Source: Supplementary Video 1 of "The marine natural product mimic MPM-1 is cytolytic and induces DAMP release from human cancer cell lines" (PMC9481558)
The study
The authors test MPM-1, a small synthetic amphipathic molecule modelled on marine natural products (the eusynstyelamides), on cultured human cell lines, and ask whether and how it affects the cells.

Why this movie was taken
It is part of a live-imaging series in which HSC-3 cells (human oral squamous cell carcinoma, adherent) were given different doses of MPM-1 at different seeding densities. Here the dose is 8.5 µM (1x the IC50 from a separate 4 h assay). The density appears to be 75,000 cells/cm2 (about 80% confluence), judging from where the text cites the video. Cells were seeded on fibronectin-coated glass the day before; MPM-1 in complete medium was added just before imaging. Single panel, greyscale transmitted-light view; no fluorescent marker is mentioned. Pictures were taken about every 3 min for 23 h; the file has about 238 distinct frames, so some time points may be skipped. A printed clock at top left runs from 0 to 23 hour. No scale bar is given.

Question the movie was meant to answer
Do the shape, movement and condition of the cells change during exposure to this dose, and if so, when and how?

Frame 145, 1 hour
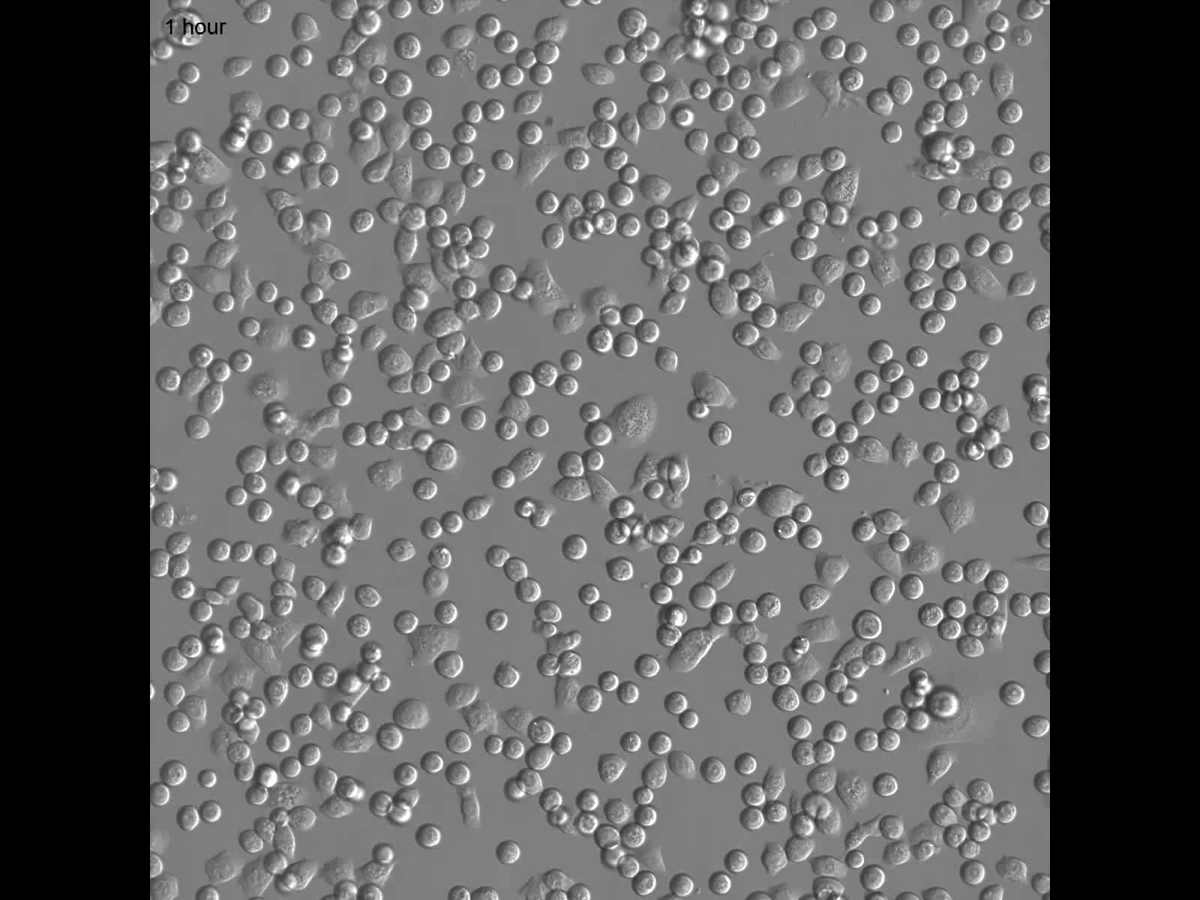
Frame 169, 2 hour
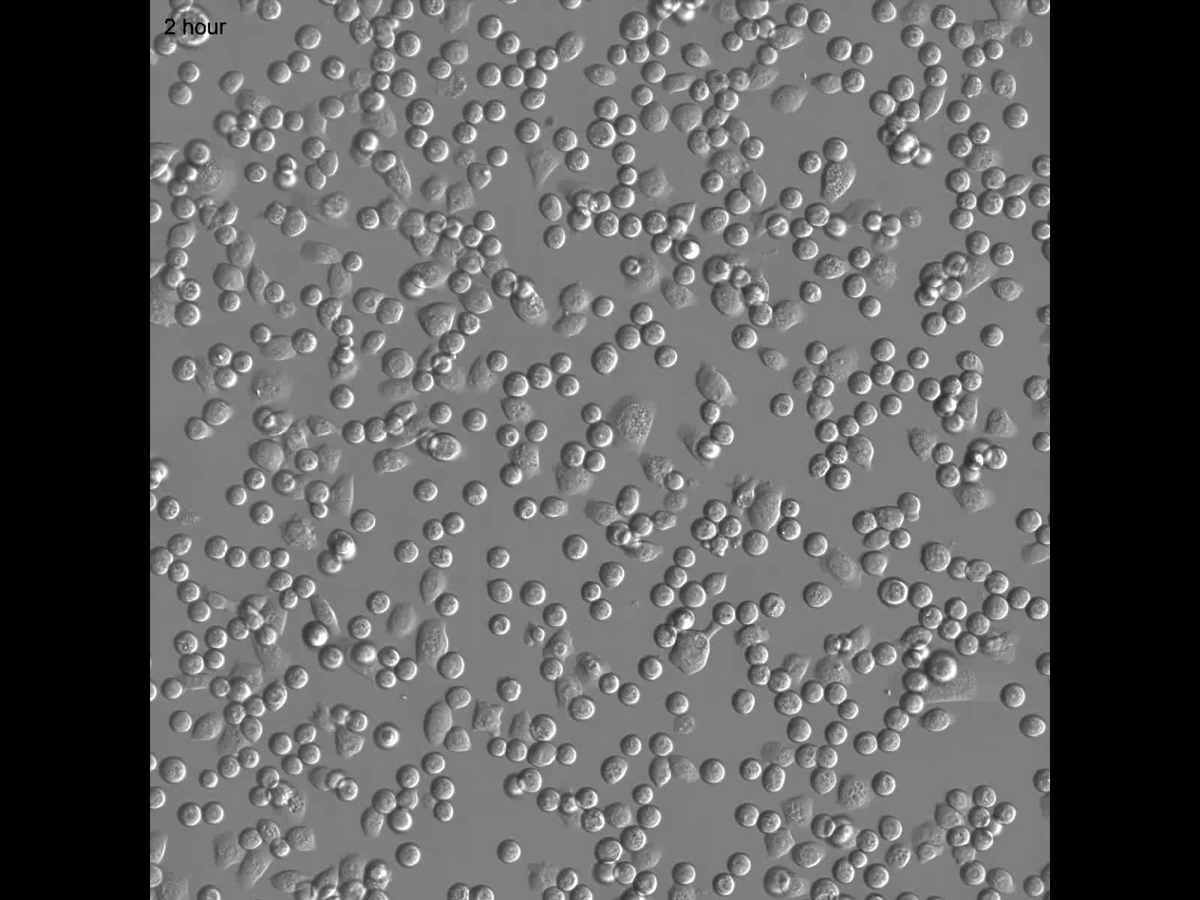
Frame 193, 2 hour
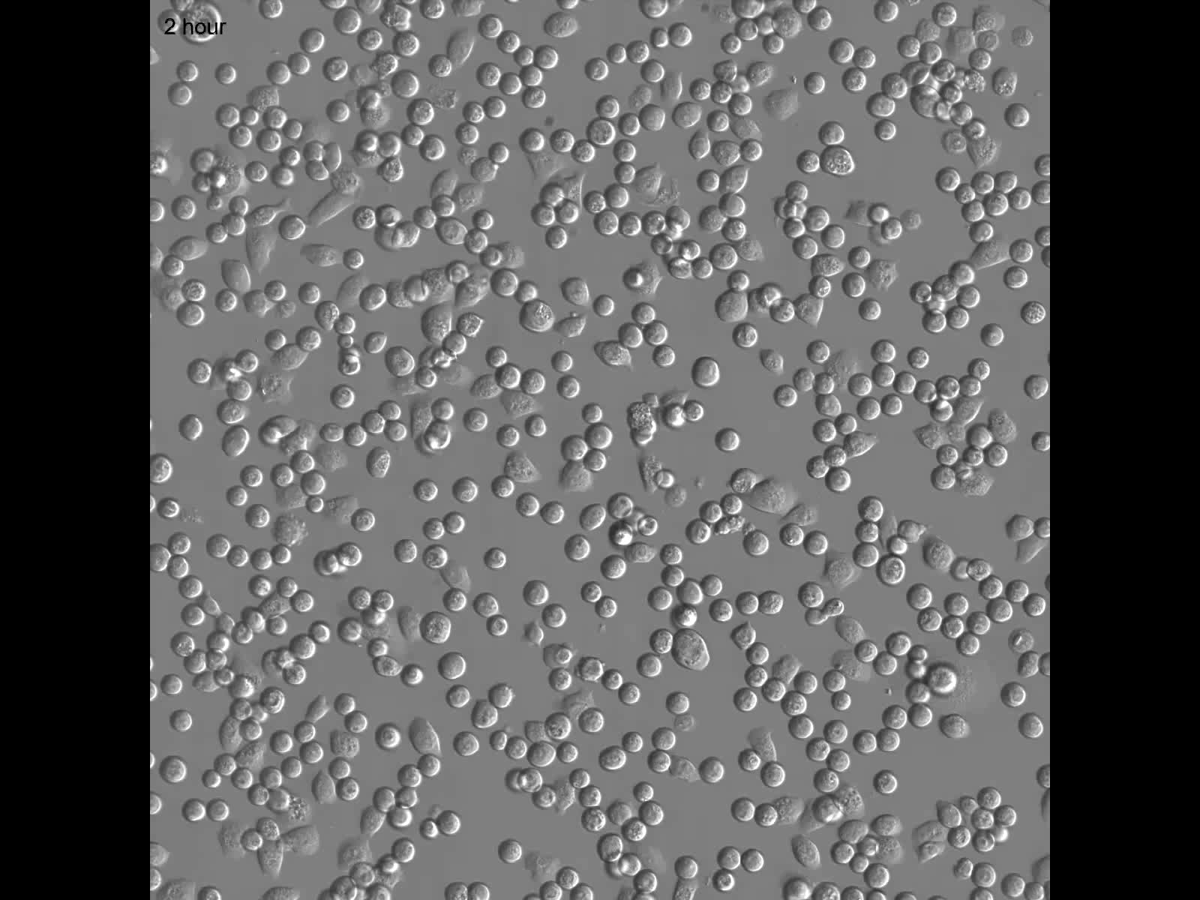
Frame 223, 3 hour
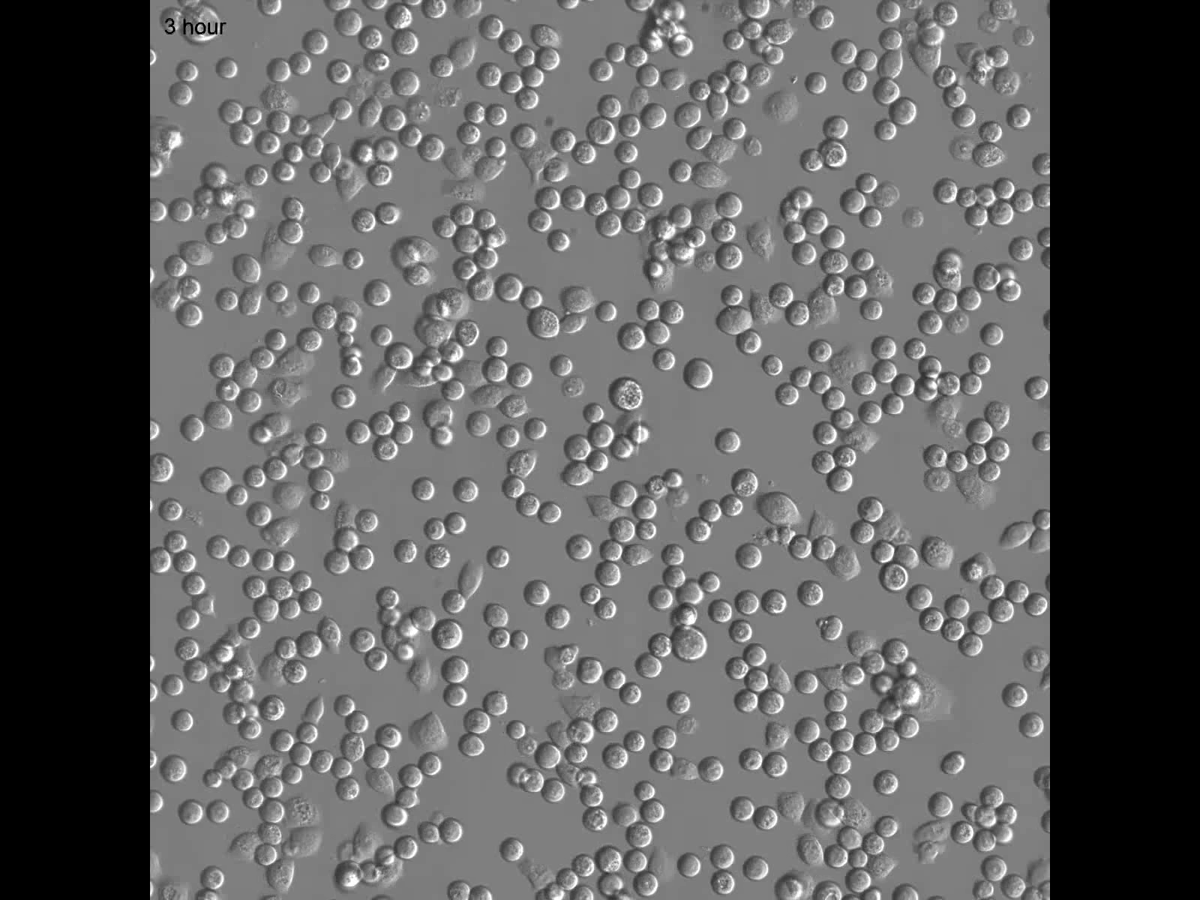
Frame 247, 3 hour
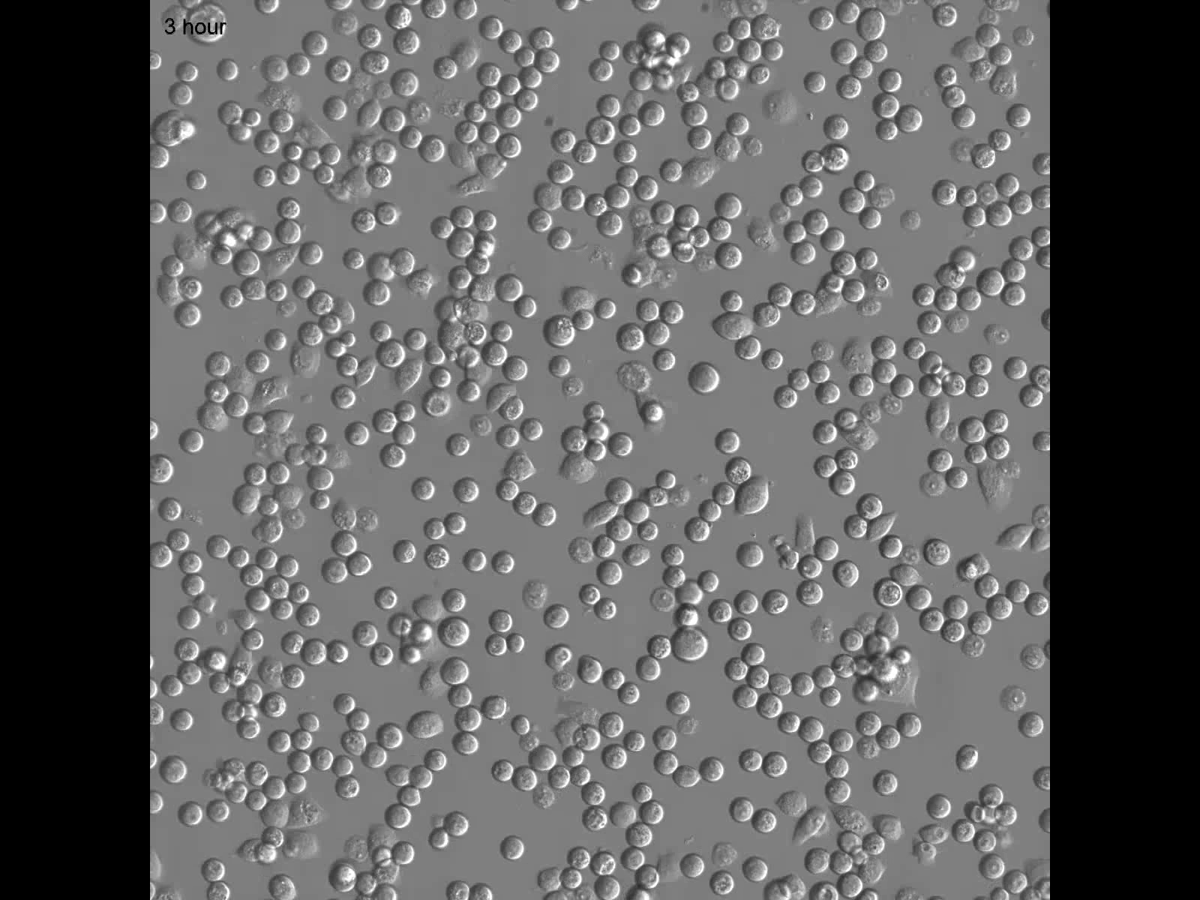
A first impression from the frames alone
Rounded cells lock in place well before they lyse. In the first 1.5 hours the arrangement of cells, round ones included, changes greatly between sampled frames. From about clock 2 hour many small spheres can be matched one to one, for example isolated pairs and singles in the sparse centre, and they keep the same spots through paling at clock 4 to 5 hours. So at least part of the population seems to stop moving 1 to 2 hours before the membrane visibly fails, while still steep-edged. A motility arrest with the barrier intact would suggest early loss of ATP, actin dynamics or signalling, with lysis as a late step. A direct detergent-like hit would not predict this. The order is seen; the cause is inference.

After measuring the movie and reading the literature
Poisoned cells round up and slow before bursting
Cancer cells given MPM-1 round up and usually slow down before each one bursts abruptly, but only about half hold their spot for the last hour, and the insides of the cells that do stay still keep changing until shortly before the burst.

The claim that round cells lock in place one to two hours before bursting is only partly right. Within the last two hours before lysis, 63 of 372 tracked cells stay within a quarter of a cell diameter; within the last hour, 194 of 372 do. Dead cells pass the same two-hour test in 358 of 366 cases, so the test can see a locked cell.

What is real is slowing. Oral cancer cells given 8.5 µM MPM-1 round up and then burst abruptly, each as a sharp fall in edge contrast, mostly just past clock 4 h. Compared with itself, a cell is slower shortly before bursting in 304 of 371 cases, yet 328 of 371 still move more than after bursting. Where a clear rounding event is found (231 of 372), it precedes lysis by a median of about 2.8 h. The one other movie, at half dose, repeats the order near clock 13 h: 83 of 105 cells slow and 8 of 106 hold for two hours. No untreated movie exists to test whether normal round cells are equally slow; Fig 3 shows only that untreated cells stay spread.

The best reading is loss of spreading and traction. Among cells not yet lysed, non-round ones keep moving 2.3-3.6 px per picture while round ones fall from 2.9 to 0.7. Against a purely geometric account, round cells slow further with time, and cells rounding in the middle of the series barely change speed on rounding.

Early energy failure is not favoured. During still steps, the interior changes more before lysis than after in 284 of 287 testable cells, and in 59 of 59 at half dose. Part of this is in-plane rolling; out-of-plane rolling could explain more. The paper's mitochondrial potential is kept at 4 h, though in another format. ATP, actin and ion leak were not imaged, so the cause is untested. Lysis as a late, separate step is supported. An instantaneous detergent burst is excluded, but slow cumulative membrane damage is not: dose and cell density set the timing.

The source paper already states that cells "became rounded, stopped moving and by 6 h looked completely damaged". Rounding before membrane failure is also described in necroptosis (PMC6294780). What remains new is small: per-cell numbers, a correction from "stopped" to "mostly slowed", and continued interior change in still cells. Actin, ATP and impermeant-dye reporters, with surface beads to detect rolling, would decide the cause.

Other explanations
1. Early ATP depletion (about 10-15%). For: slowing with edges still steep. Against: interior change until lysis in 284 of 287 cells, unless passive; paper's TMRE not lost at 4 h, measured on trypsinised cells at other density and in a different format. Untested in these cells.
2. Primary actin or adhesion signalling defect (about 30%, can underlie the best explanation). For: microvillus-like protrusions lost in the paper's SEM. Against: no actin data; direct test unavailable.
3. Slow cumulative surface-active membrane damage with sublytic leak (about 35%, can underlie the best explanation). For: the paper's dependence on molecules per cell, and half dose delays everything. A slow detergent-like hit could thus give this order; only an instantaneous burst is excluded. Whether the barrier is intact to ions before lysis is untested: DIC cannot show it.
4. Crowding (<5%). Isolated round cells are slower than touching ones, 0.55 against 0.75.
5. Tracking, codec or focus artefact (<5%). Same-picture lysed controls behave differently, and the order is visible by eye.

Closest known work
Nearest: PMC9481558 (source, opened), same movie, same order in one sentence. Left as new: numbers per cell, the correction that 2 h arrest is rare, and interior change continuing in still cells.
PMC10098121 (passages opened): related MPM-4:2 slows HSC-3 wound closure, dying-looking cells still moving at 24 h. Same: motility impaired before complete death. Differs: population assay, other compound.
PMC6294780 (passages opened): necroptotic macrophages detach and round up before Sytox entry. Same order; differs in trigger and cell, and the passages read report no cell speed.
PMC4755540 (LTX-401; passages opened): LysoTracker changes before gross morphology; no motility in the passages read.
PMC4741498, PMC3667183: search results only, not opened.

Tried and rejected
Loose lysis detector (596 cells) gave false early events; replaced by the strict set. Regression of speed on time and shape was confounded and not used. The first round/non-round comparison included lysed cells; redone. First tracking run failed on a black picture in S2, removed. Crowding rejected. Rolling only partly excluded. Title/abstract literature searches gave no closer quantified case.

